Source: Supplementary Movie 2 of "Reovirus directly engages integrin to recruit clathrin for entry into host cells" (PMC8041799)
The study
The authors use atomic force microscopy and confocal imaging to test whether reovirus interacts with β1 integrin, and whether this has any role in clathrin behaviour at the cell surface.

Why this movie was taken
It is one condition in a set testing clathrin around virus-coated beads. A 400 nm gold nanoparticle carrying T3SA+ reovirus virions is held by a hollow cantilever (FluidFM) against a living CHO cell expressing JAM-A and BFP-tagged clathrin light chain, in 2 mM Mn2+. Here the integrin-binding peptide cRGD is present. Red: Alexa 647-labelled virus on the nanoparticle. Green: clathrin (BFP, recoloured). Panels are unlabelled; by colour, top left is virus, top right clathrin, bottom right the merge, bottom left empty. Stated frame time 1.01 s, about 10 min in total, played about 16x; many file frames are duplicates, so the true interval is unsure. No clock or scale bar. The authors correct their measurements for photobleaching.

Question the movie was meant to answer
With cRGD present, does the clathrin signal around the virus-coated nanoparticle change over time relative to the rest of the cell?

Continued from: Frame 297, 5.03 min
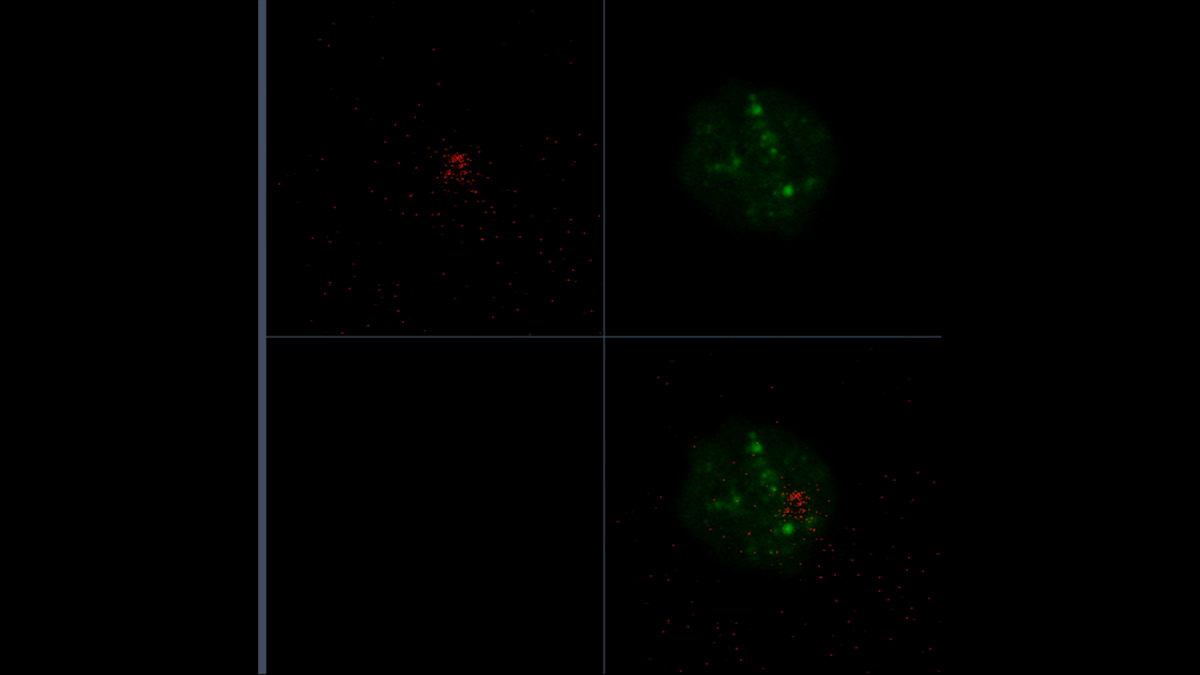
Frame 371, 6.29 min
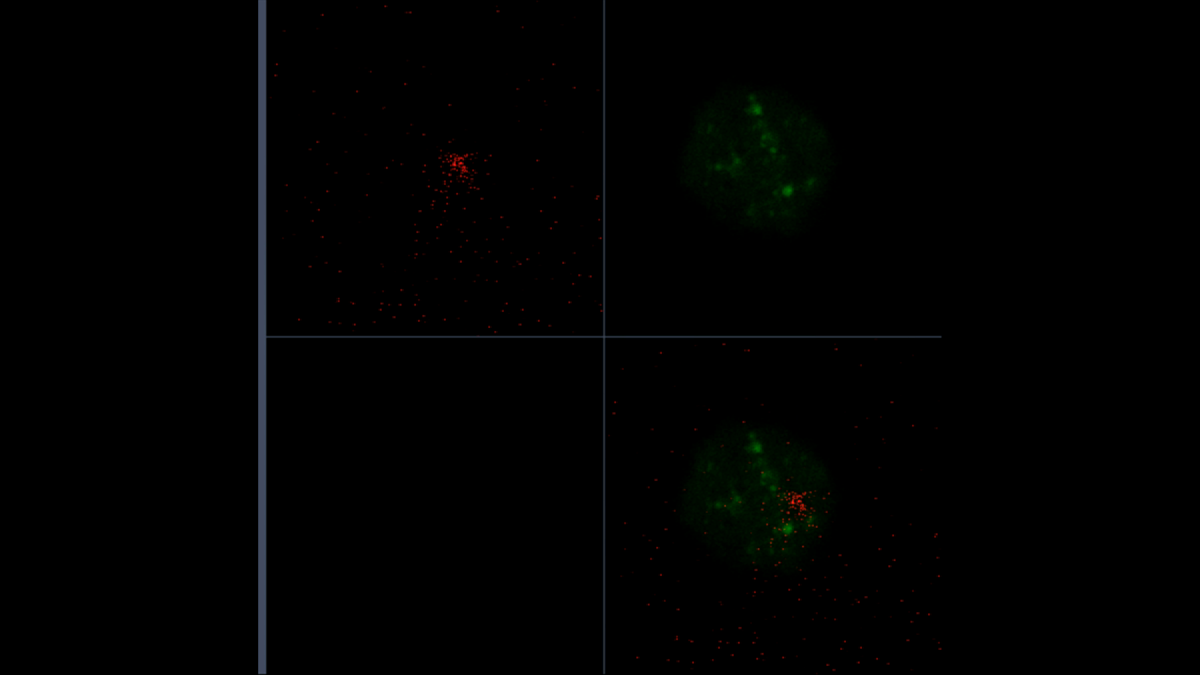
The cell still gathers no visible clathrin at the virus, and its tagged light chain loses about a third of the little fluorescence that remained. The cytoplasm and the compartments dim together without a step, and the round body beside the virus fades with them. This gradual tail after the steep early loss is what bleaching of a shrinking fluorescent pool would give.

The cell outline looks slightly smaller and smoother, and the lobe on the far margin is hard to make out. It fades about as fast as other thin edges that did not move, so faint cytoplasm dropping below detection explains most of this, and little retraction need have occurred.

The virus keeps its place and roughly its brightness. Because the cantilever holds the particle, the lack of inward movement says nothing about whether the cell tried to take it up. The missing focus or ring still fits cRGD limiting integrin-dependent recruitment.

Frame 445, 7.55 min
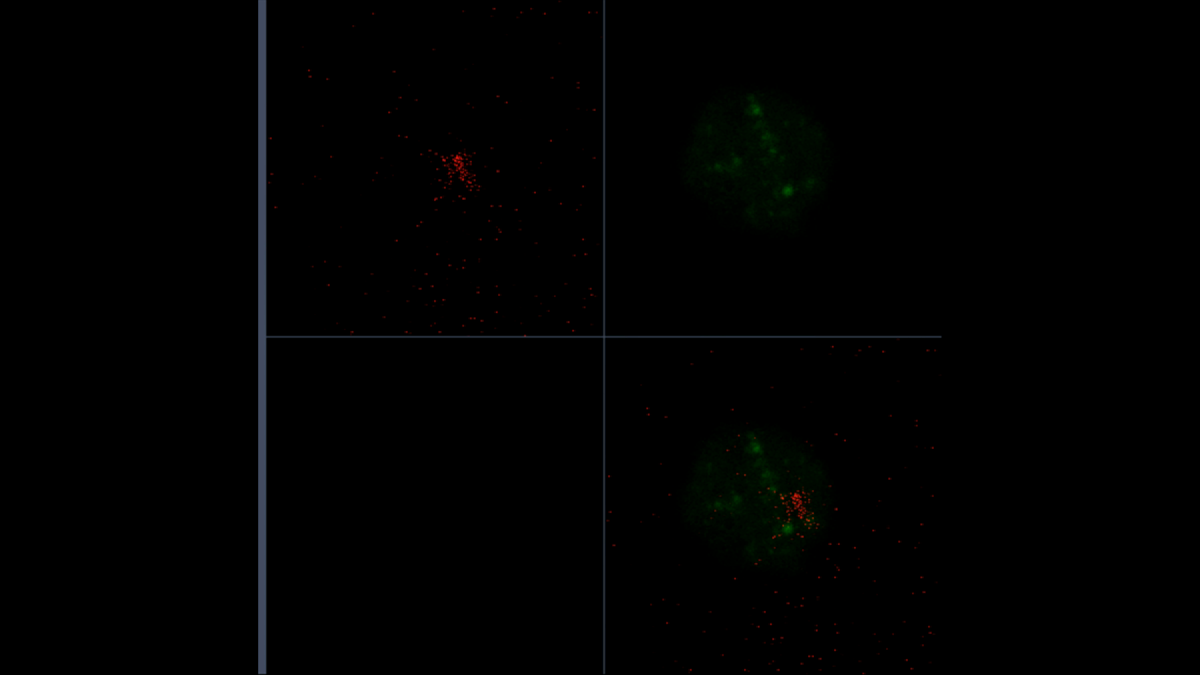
The cell again gathers no visible clathrin at the virus, and its tagged light chain loses a little over a quarter of what remained. The cytoplasm and the fixed compartments dim together, and the round body beside the virus stays the brightest but fades too. The faint margin recedes slightly, which is probably mostly thin cytoplasm falling below detection rather than the cell contracting; the far lobe fades faster than other thin edges, so it may also be retracting.

The virus signal repeatedly extends toward the smaller clathrin body near the margin. Because this tail returns at the same place and strength, it is a weak, fixed source, probably light from the cantilever tip or virus on it, sampled by few photons. It does not advance, and the small body dims rather than gains, so it shows neither virus entry nor recruitment.

This prolonged absence still fits cRGD limiting integrin-dependent recruitment, but the weak signal makes a small relative gain increasingly hard to exclude.

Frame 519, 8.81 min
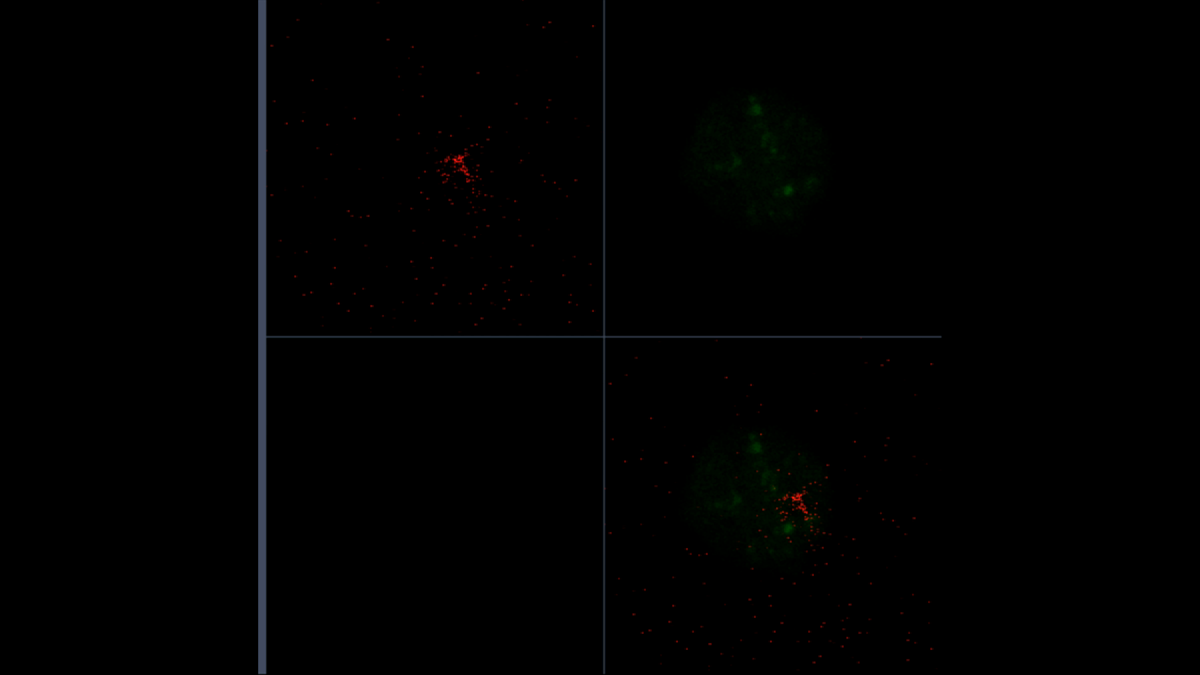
The cell still makes no visible clathrin coat at the virus, and little else changes: its tagged light chain loses about another third of its remaining fluorescence in the cytoplasm, and every compartment dims too. The chain of small bodies leading toward the virus grows fainter in place, and the round body beside it remains the brightest while dimming too. Nothing replenishes the signal, as expected if the whole cell is being bleached: clathrin exchanging between coats and cytosol would bring in mostly dark molecules, and new BFP is probably made and matured too slowly to compensate within minutes.

The virus signal keeps its place and shows no steady loss. Its tail toward the marginal clathrin body looks stronger in some frames than others, as few photons from a fixed source would, and does not indicate uptake.

The result still fits cRGD limiting integrin-dependent recruitment. With so little fluorescent clathrin left, however, this late absence adds less evidence than the earlier, brighter period.

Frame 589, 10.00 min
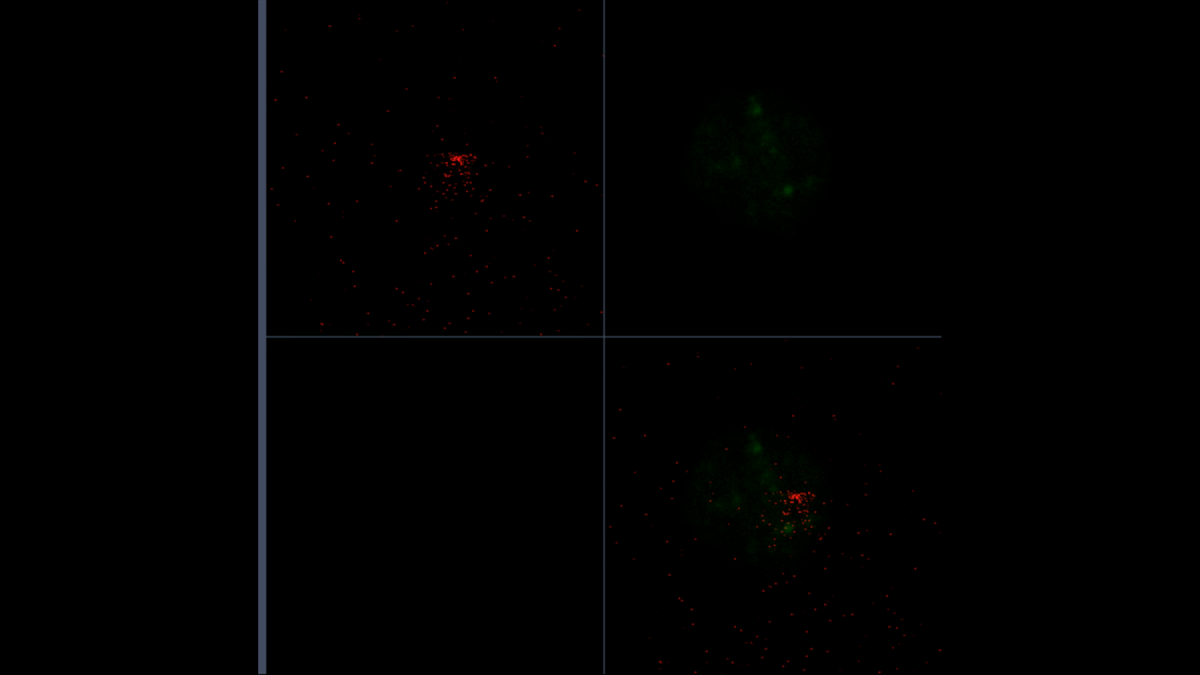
The cell ends the recording without a visible clathrin focus or ring at the virus, and its tagged light chain fades further in cytoplasm and compartments alike, the thin cytoplasm now at about 2% of its starting signal. The round body beside the virus is still about a fifth brighter than the body near the opposite margin, as it has been since 3.8 min. They fade in proportion, so they do not converge, which fits pre-existing clathrin bleaching in place, not a pool being fed near the virus.

The virus signal stays put without steady loss. Its two faint arms, one toward the round body and one toward the marginal one, keep their places and are only sampled unevenly, so nothing here indicates uptake. The scattered specks are consistently denser on one side, even beyond the cell; some are probably out-of-focus light from the cantilever, which may also form the arms.

Overall, the movie shows no recruitment at the virus, as expected if cRGD blocks an integrin-to-clathrin link: the patch beneath it has stayed at about 70–75% of the clathrin signal immediately around it since 0.44 min. Weak contact, an off-plane coat or a small gain beneath the bleaching remain possible; comparison with untreated cells must decide whether cRGD is the cause.

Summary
From other work, reovirus σ1 binds sialic acid and JAM-A, while β1 integrin binds λ2 and can help recruit clathrin in some cell types (PMC11898697). Here Mn2+ activates integrins while cRGD occupies their RGD-binding site, so receptor attachment should remain possible with the integrin-clathrin link impaired. At 0.00 min, the cell's tagged clathrin fills the cytoplasm and large masses, over a fifth of the cell being saturated, and the virus lies over a clathrin-poor patch. The cytoplasm keeps about half its signal at 0.68 min, a tenth at 5 min and 2% at 10 min. As it dims, the masses resolve into separate bodies that hold their positions, so cell-wide BFP bleaching explains the loss better than redistribution. One body beside the virus stands out by 2.52 min and stays about a fifth brighter than a body near the opposite margin from 3.78 min to the end. The virus keeps its site and brightness throughout, with two faint fixed arms that are probably light from the probe tip. The cell makes no clathrin focus or ring there. The cantilever's hold means this stability cannot demonstrate receptor binding.

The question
Clathrin around the virus falls with the rest of the cell and shows no sign of recruitment. From 0.44 min to the end the patch stays at about 70–75% of the clathrin immediately around it. Relative to the rest of the cell it falls from about 0.9 to 0.7 by 1.5 min, largely because saturated regions elsewhere are slow to dim on the display, and drifts back to nearly 0.9 at the end. That late drift is probably not recruitment: thin, dim cytoplasm elsewhere falls below the display floor, no focus forms, and a dye-coated bead without virus also shows a slight late rise. In the companion movie without cRGD, clathrin at the virus relative to the surrounding area rises from 1.1 to 1.8 within a minute and above 4 by 7 min, with an absolute gain despite bleaching, so recruitment of that size would have been seen here. Attribution to cRGD is therefore supported but rests on one cell per condition, and the virus signal in the untreated movie also brightens early, so its contact or focus differed. A small or off-plane coat remains possible. The frames between about 2.5 and 6.3 min are most useful, because little is saturated and enough clathrin still fluoresces. A measuring region that includes the round body could mislead.

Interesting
The large clathrin bodies barely move from 0.44 to 10.00 min. They could be Golgi-associated pools or overexpression clusters with slow exchange; I am confident they stay put, but not of their identity. Golgi and endosome markers, photobleaching recovery of single bodies, and endogenously tagged clathrin would test this.

The virus sits over a clathrin-poor patch already present at 0.00 min. The particle could be indenting the cell, or the patch could be a vacuole. A similar patch elsewhere makes chance placement plausible, so confidence in a contact effect is low. Membrane-labelled z-stacks before and after approach, at different forces, would distinguish these.

The margin away from the virus changes shape: a shallow shoulder at about 1.2 min, a lobe that pushes out within half a minute at about 3 min and persists past 5 min, and a smaller bulge that appears at about 3.5 min and flattens by 5 min. They could be blebs or protrusions, perhaps influenced by Mn2+ or illumination. I am confident that the lobe and bulge appear, but not that the lobe retracts, because bleaching hides thin cytoplasm. Membrane and actin reporters, without virus or with less light, would test this.

